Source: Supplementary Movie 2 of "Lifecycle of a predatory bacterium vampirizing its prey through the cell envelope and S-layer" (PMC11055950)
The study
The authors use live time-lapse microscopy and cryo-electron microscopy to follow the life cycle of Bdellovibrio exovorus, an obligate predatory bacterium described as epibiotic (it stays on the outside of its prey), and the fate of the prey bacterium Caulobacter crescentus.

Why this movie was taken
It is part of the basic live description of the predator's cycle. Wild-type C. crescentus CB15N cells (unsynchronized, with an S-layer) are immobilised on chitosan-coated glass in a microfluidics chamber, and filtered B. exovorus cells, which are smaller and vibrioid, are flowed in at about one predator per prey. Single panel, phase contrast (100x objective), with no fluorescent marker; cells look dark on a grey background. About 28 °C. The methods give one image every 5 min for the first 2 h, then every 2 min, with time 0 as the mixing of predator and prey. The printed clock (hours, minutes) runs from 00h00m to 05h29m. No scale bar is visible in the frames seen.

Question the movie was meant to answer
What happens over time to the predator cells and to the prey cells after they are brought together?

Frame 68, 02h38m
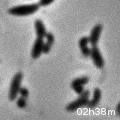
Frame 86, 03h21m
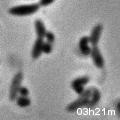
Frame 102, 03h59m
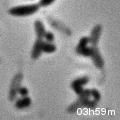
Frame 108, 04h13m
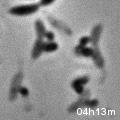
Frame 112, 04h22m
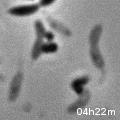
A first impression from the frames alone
The distal part of the predator keeps growing while the anchored, prey-contacting lobe stays compact. Frames show: on the stalked daughter the predator is already two dense lobes with a thin link by about 02h29m-02h38m. After that the outer lobe enlarges, elongates and becomes two-lobed by about 03h47m-04h04m, while the inner lobe barely changes. On the middle cell the upper, anchored lobe likewise stays round while the lower one lengthens from about 03h26m to 04h32m. Inference: if the anchored pole is the feeding end, nutrients must pass through the compact lobe to the growing distal part. Cytoplasm or periplasm may therefore stay continuous across the visible constriction, or growth may be restricted to the pole away from the prey. An early basal constriction followed by a distal one would be ordered, asymmetric non-binary division. Alternatives: the round lobe is a cell seen end-on, the distal part comes into focus, or the distal lobe feeds through its own contact with the prey.

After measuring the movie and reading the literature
Predator's far end enlarges while attached lobe stays small
In two Bdellovibrio exovorus cells feeding from outside on Caulobacter, the far lobe enlarges and becomes two cells while the attached lobe changes little in the image; the paper's own figures already picture this, and flat images of a coiling cell cannot show that only the far end grows.

The tests that would decide the mechanism, wall labelling of the predator and a continuity assay across the neck, cannot be run on this movie, and the other growth movie gave no clear repeat.

Bdellovibrio exovorus feeds from outside, through one pole fixed to its prey, and usually leaves as three daughters. The first reader noticed that after an early waist the lobe touching the prey stays compact while the outer lobe enlarges and becomes two-lobed.

As a description this holds in 2 of 2 named predators. On the stalked daughter the outer lobe gains 69% in area and 90% in summed darkness between 02h29m and 03h54m, while the inner lobe loses 22%. A reference prey lost 17%, so the inner lobe is flat. The middle predator is similar, but its inner lobe first rose 18% and its early outer values overlap the prey. In both, the outer doublet leaves first and the anchored body last. The anchored lobe is not inert from the start: on the stalked daughter it grew until about 02h15m.

The simplest account is triplet formation, two of the three daughters lying beyond the first waist, with constriction during growth. Projection adds contrast. The predator coils in Z, and round bodies in one frame are followed by a 12.7-px-long one in the next, with 26-55% more darkness. At the end each outer daughter is 58% darker than the anchored one, so three equal daughters, one upright, remain possible. Rotation does not easily explain a 90% outer gain.

Movie 3 does not extend it. One doublet's distal gain appears only as it swings before release; the central predator lengthens smoothly and splits into near-equal halves. So 2 of 4 measurable predators show it.

The paper already pictures it. Fig. 4a numbers a round anchored body 1 with 2 and then 3 beyond it. Supplementary Fig. 2b marks successive waists and growth after constriction. The text says constriction starts during growth, citing this movie, and that progeny come from the distal end. Unsaid are the plateau of the anchored lobe and that the first visible waist here is basal, whereas the Fig. 3c legend places it distally. In B. bacteriovorus, septation is described as synchronous. Six searches found no lobe-resolved study.

Verdict: real in two cells, mostly already shown, with distal-restricted growth and nutrient relay untested.

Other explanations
1) Pure orientation or focus effect, parts gaining equally: about 15%. For: documented Z-coiling; 26-55% darkness change on rotation; distal tip of the stalked predator faint and out of focus early; no clear repeat in movie 3. Against: +90% outer gain and the same divergence in 2 of 2 named predators. 2) True distal-restricted growth, the anchored compartment finished and only relaying nutrients: about 15%, overlapping the best explanation. For: flat inner lobe from 02h29m to 03h54m on one cell. Against: inner lobe grew earlier, +18% after f66 on the middle cell, near-equal halves in movie 3. Needs predator wall labelling and a photobleaching test; neither can be run on this movie. 3) Distal lobe is a second attached predator: <3%; it arises continuously from one cell and no arrival is seen. 4) Distal lobe feeds by its own contact: about 5%. The middle predator's tip touches the prey (frames 52-100); the stalked one's is not visibly joined to it.

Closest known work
PMC11055950 (source, opened in parts) is nearest: same cells, constriction during growth, distal progeny, anchored cell last; left as new is only the per-lobe measurement in 2 cells and the basal position of the first visible neck. PMC7186360 (opened, passages): B. bacteriovorus filament septates synchronously inside prey; DivIVA sets daughter proportions; no anchored compartment. Search results only, not opened: PMC10294633 (binary or non-binary fission by prey size), PMC11025332 (polar hub proteins), PMC10633639 and PMC12815258 (Saccharibacteria epibionts; the second abstract mentions budding), PMC8080830 (Vampirococcus). Six searches gave no lobe-resolved growth study of B. exovorus.

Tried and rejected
Simple thresholding merged the stalked predator with the prey, so watershed with a prey cut line was used. A static bent cell was tried as a control, but another prey enters its box at about 01h56m: discarded. The lower-right predator is covered by the clock. Movie 3's stalk predator gave unstable cuts. My first reading of the upper-left doublet as a weak repeat (+28%) was withdrawn: the gain comes only just before release.

